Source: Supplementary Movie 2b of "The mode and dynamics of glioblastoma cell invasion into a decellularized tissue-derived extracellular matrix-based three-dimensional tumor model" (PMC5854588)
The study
The authors make a hydrogel from decellularized brain tissue of glioblastoma patients (pdECM, blended 10:1 with collagen), embed tumorspheres of patient-derived glioblastoma cells in it, and film the cells that leave the spheres. They compare this matrix with collagen and test inhibitors of matrix-remodelling enzymes.

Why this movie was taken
It is one of a set (2a to 2f) of close views of individual cells in the pdECM hydrogel, used to compare migration between cells of different shape; the authors class cells by the ratio of cell body to protrusion. No inhibitor is mentioned for this set. The image is a single greyscale panel that looks like transmitted light, with no fluorescent marker indicated. The movie has 25 frames; the frame interval is not given (the invasion assay lasted 72 h). The white scale bar is unlabelled; it is probably 100 µm, as in the related figure, but this is not certain.

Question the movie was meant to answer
How do the shape, protrusions and position of individual cells in this matrix change over time?

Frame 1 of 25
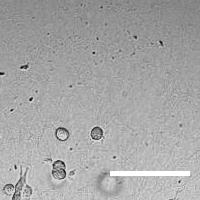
These are patient-derived glioblastoma cells in a hydrogel of decellularized patient brain matrix blended with collagen. To move through such a gel, a cell generally pushes out an actin-driven protrusion, grips the matrix and uses actomyosin contraction to pull its body and nucleus forward; in brain slices, glioblastoma cells use integrins, CD44 and myosin motors in this way (PMC11082118). Where the pores are tighter than the nucleus, a cell must squeeze through or open a path with matrix-degrading enzymes. The movie asks how individual cells' shape and protrusions relate to their displacement; with no inhibitor mentioned, this is probably their unperturbed behaviour.

At the start, most cells in view are unpolarized. Two solitary cells are nearly spherical, about 18 µm (left) and 16 µm (right) across if the bar is 100 µm. The left one shows no resolvable protrusion and the right one only faint tufts along its lower flank, so neither has an evident front. Their smooth, intact outlines suggest living cells, though a still frame cannot separate resting, pre-mitotic or poorly attached states. Below them, two rounded cells press together along a flattened contact; they could be recent daughters or simply adherent neighbours. Only the spindle-shaped cell at the lower left edge is clearly polarized, extending two slender processes into the gel, as a cell probing alternative paths would. Round cells flank it, and a blurred round body probably marks another cell at a different depth.

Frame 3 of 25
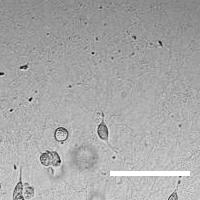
The right-hand solitary cell has broken symmetry, so its round state was not a fixed identity. It first sharpened at one corner, then became a spindle with opposed processes, the upper one apparently forked. Actin assembly probably drives these extensions and matrix adhesions hold them. Its body shifted only about 8 µm (if the bar is 100 µm), so shape change has outpaced travel, and two opposed processes leave its front undecided.

Its round neighbour stayed put: a fine process appeared briefly and was lost from view, suggesting a probe that failed to anchor, although it may have left focus.

The touching pair swung about a quarter turn and moved roughly 18 µm without separating, while the thin processes around it changed position. Traction from these could turn the pair, but their origin is unclear.

At the lower left, the spindle cell now shows one process instead of two, consistent with selective retraction. Another spindle cell is entering at lower right, process first.

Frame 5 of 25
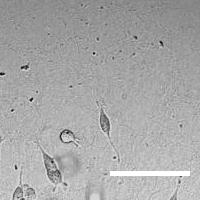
The cells are now turning polarity into movement in different ways. The right-hand spindle cell advanced in two steps: its forked upper process lengthened while the body stayed almost still, then the body moved about 10 µm toward it (if the bar is 100 µm). This fits extension and anchoring followed by actomyosin pulling. The opposite process also reached further into the gel, so it is not simply a tail stretched by the advancing body, and the cell could still reverse.

The touching pair elongated into a tandem spindle, with a boundary still visible between the bodies and protrusions only at the far ends. Their contact may suppress protrusion there, as in contact inhibition of locomotion; whether they are sisters remains unresolved.

The solitary round cell polarized and began to move while still round. It put out a faint process on a new side as its body moved about 8 µm the same way, then slipped back about 3 µm as the process became a clear fork. A first weak grip probably pulled the body forward and partly gave way.

Contrary to my earlier note, the lower-right cell is not entering: its body receded while its process remained extended.

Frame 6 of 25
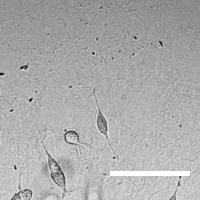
The round cell keeps travelling without losing its spherical shape. Its body moved about 6 µm (if the bar is 100 µm) toward its forked process, whose branches lengthened and spread apart. The branches probably gripped the gel and contraction pulled the body after them. A dark speck that overlapped the cell now lies at its trailing edge, but it has wandered by about 7–14 µm at a time since the start while the embedded specks stayed put, so it is probably a loose particle in a fluid-filled space and reports nothing about the gel. So a rounded body need not mean an immobile cell.

The right-hand spindle cell is back in its extension phase. Its upper process reached about 14 µm further while the body shifted only 3–4 µm, and the opposite process thinned and shortened by roughly 5 µm. This favours the upper end as the front, though reversal remains possible.

The touching pair slimmed and shifted about 7 µm toward its lower end, still in contact, while the lower fork narrowed into one main process. At lower left, the spindle's body drew back but its thin process stayed out, probably still anchored.

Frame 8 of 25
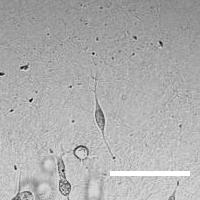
The round cell has now completed a full pull-and-jump cycle. Its branches first gathered into a thicker process and its body became pear-shaped while barely moving; then the body jumped about 20 µm (if the bar is 100 µm) into the space the branches had occupied, leaving only short stubs. Tension probably built against an anchored process until adhesion behind the cell or a tight pore gave way. The loose speck behind it moved about 11 µm before the jump and only about 4 µm during it, so it gives no evidence of gel recoil.

The right-hand spindle paused, then its upper tip advanced about 19 µm and its body about 8 µm. The rear process stayed anchored and lengthened, now behaving like a stretched tail, which strengthens the case for an upper front.

In the tandem pair, the lower cell moved further than the upper, narrowing their contact to a waist. They are pulling apart but remain joined, and a fine strand now links the pair's upper end visually to the round cell, though contact is unproven.

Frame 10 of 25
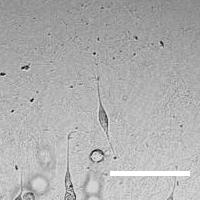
The round cell is now migrating steadily without elongating, in contrast to its earlier pull-and-jump. Its body covered about 10 µm, then 9 µm (if the bar is 100 µm), toward the spindle cell's rear process, with only short, fine processes at its leading side. Weak, quickly renewed grips in an open part of the gel could explain this, though squeezing driven by cortical contraction is also possible.

The spindle cell, despite its longer processes, stalled. Its upper fork resolved into one main process while the body shifted back and sideways 3–4 µm and the tail end stayed fixed. Opposed, anchored ends probably hold it under tension.

The touching pair shows that process growth need not predict body direction: its upper process grew long and hooked while both bodies moved the other way. The upper body closed on the lower, so my reading that they were pulling apart was premature. That process passes the round cell, making the suspected link unlikely.

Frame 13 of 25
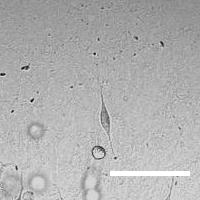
The touching pair has let go of its long hooked process: about 45 µm of it (if the bar is 100 µm) withdrew within one frame interval while the upper body moved some 13–18 µm the other way. The process had probably become a stretched tail that detached and recoiled. The pair then left view almost entirely, trailing only a thin process.

The spindle cell is held nearly in place. Its upper tip forked again and splayed, ending only about 5 µm shorter, while the body shifted about 2 µm, mostly sideways, and the rear tip stayed fixed. The upper grips are being exchanged without moving the body, as expected if pulls from the two ends nearly balance. This weakens my case for a settled upper front.

The round cell's steady run did not last: it drifted back slightly with no resolvable process, then moved about 7 µm toward the spindle while still round. Cortical contraction could drive that, but a fine or out-of-focus process, or gel movement, remains possible.

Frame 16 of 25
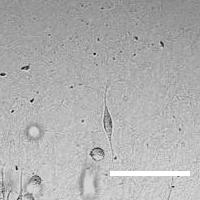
The spindle cell keeps probing at its upper end while its body yields toward the other. The upper process first shot out about 8 µm (if the bar is 100 µm), withdrew about as far into a small splayed fork, then narrowed to a thin tip displaced sideways. The body shifted about 5 µm, partly sideways and partly toward the rear process. That process stayed extended but swung off the spot where its tip had ended since about frame 8, so it is no longer held there. The upper branches probably fail to hold enough matrix to counter pull from the rear, so the upper end now looks more like an exploring end than a settled front.

The round cell has nearly stalled, drifting only about 2 µm away from the spindle. By the end it shows a small bump on its far side, either a bleb or a new process, which could mark repolarization.

At lower left, a blurred cell at another depth first showed a sharp arc, then a dark, granular body beside its blurred image, so cells here also move between depths. At lower right, a speck beside the thin process shifted about 6 µm toward the departed body, consistent with traction on the gel.

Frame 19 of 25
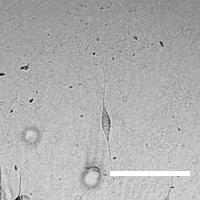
The round cell is migrating again, but not toward the small bump on its far side: that bump had vanished by the next frame, so my suggestion that it marked repolarization looks wrong. The cell instead moved away from the spindle's body in lengthening steps, about 4 then 10 µm (if the bar is 100 µm), still round and with no resolvable process. A deeper or shallower cell below it shortened from an elongated to a rounded form. The two now overlap, and only a sharp arc remains. The arc could be the round cell's edge, but the lower-left cell showed a similar arc as it came into focus, so it could equally be the blurred cell rising; the round cell can no longer be followed with confidence.

The spindle's body has nearly stalled, staying within about 1–2 µm per frame while its upper fork extended briefly and fell back. Its rear process is not a passive tail: having left its old end point, it was seen reaching about 12 µm beyond that level, then became harder to follow. Both ends are probing, which could keep the pulls on the body balanced.

At lower right, a body's tapered end has reappeared along the persistent thin process, so that process probably remained a usable anchor.

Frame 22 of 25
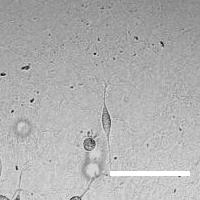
A round cell in sharp focus now performs the pull-and-jump cycle, but it may not be the cell I had been following. That cell measured about 18–20 µm across (if the bar is 100 µm), with a pale centre; this one is about 16 µm, dark and granular, and a second blurred body appears beside it, so it may have risen from another depth as the first left focus. A focus change in one cell could explain part of this. It moved only about 2 µm while its forked process thickened and its body lengthened slightly, then jumped about 23 µm, round again with several short leading processes. Tension probably built against anchored branches until resistance behind gave way. The nearest embedded speck did not move, so gel-wide pulling is not supported.

At lower right, local pulling is better supported. As the thin process vanished within one interval, the speck on it jumped about 9 µm toward the departed body, then sprang back about 5 µm and stayed there, as if the process had dragged matrix and let go.

Another round cell below has entered view; its long process forked while its body slipped back about 5 µm, so reach again outpaced travel. The spindle remains stalled, still re-forking at its upper tip.

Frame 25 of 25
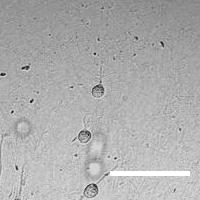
The spindle cell has finally released its rear and become round, so its elongated shape was one phase of migration rather than a fixed type. Its upper process first drew back about 10 µm (if the bar is 100 µm) into a short, splayed brush while its body held still and most of its rear process vanished from view, probably by detaching. Its body then jumped about 34 µm to the level of that brush and rounded up, as expected if tension held by the rear was suddenly freed. My view of the upper end as only exploratory was therefore wrong; it became the front. A new thin process now reaches ahead.

The lower cell followed the same order: its fork consolidated into one straight process, then its body jumped roughly 25 µm along it and stopped. Most nearby specks barely moved, arguing against bulk gel drift.

The sharply focused round cell took smaller, zigzag steps of 3–7 µm, renewing short processes before forming a longer fork. Cell shape here thus tracks the stage of movement, with the largest jumps consistent with anchorage and release.

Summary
Glioblastoma cells in this patient-derived matrix moved by reaching into the gel, holding it and pulling the body after. Actin-driven extension, integrin or CD44 adhesion and actomyosin contraction probably drive these steps, as found for glioblastoma cells in brain slices (PMC11082118), but no marker shows them here. At frame 1 two solitary cells were round; by frame 3 one had become a two-ended spindle. It advanced to about frame 8, then stalled through frame 23, with a small sideways and backward drift by frame 16, while both ends kept probing. Between frames 22 and 25 its rear process disappeared, and its body jumped about 34 µm (if the bar is 100 µm) and rounded up. The other cell stayed mostly round: it jumped about 20 µm by frame 8, continued steadily to frame 10, stalled by frame 16 and moved on to frame 18. It then overlapped a blurred cell; the round cell that emerged by frame 20 and jumped by frame 22 was smaller and darker and may be a different cell. A touching pair elongated together, dropped a long process and largely left view by frame 13. Frame interval is unknown, so speeds cannot be given.

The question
The movie answers partly. Shape changed within individual cells: the spindle cell went from round (frame 1) to bipolar (frames 6, 10, 19) and back to round with one process (frame 25). Protrusions extended, forked, consolidated or withdrew, often while the body barely moved. Displacement was intermittent: the spindle cell ended roughly 54 µm from its start, but only about 20 µm by frame 18. Over those same frames the mostly round cell got about 59 µm from its start. Long processes therefore did not guarantee movement, and the rounder cell went further while both could be followed. With few cells, movement between depths and no calibrated time or scale, the movie cannot establish a general link between shape and migration.

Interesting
First, several large jumps followed a period when a process thickened or consolidated and the body hardly moved (frames 6–8, 20–24). This could mean stored tension released by rear detachment or by the nucleus clearing a tight pore. I am fairly sure of the sequence, unsure of the cause. Imaging adhesions and nuclei with traction beads, with and without myosin II inhibition, would separate these. Specks can mislead here: one wandered freely throughout, but another, lying on a process at lower right, crept toward its cell, jumped about 9 µm as the process vanished and sprang back about 5 µm (frames 19–21), which does suggest local pulling on the gel.

Second, the spindle cell's upper end kept re-forking without advancing the body (frames 10–22), while its rear process left its old end point and was seen reaching further (frames 15–20), yet the upper end finally led. Competition between two pulling ends, settled when the rear let go, may limit progress. Confidence is moderate, from one cell. Laser cutting the rear process should trigger a forward jump if this is right.

Third, the touching pair moved as a tandem, with protrusions resolved only at its outer ends (frames 5–10). Contact may suppress protrusion, or sister cells may remain joined. Confidence is low. Lineage tracking, a midbody marker and N-cadherin blocking could distinguish these.

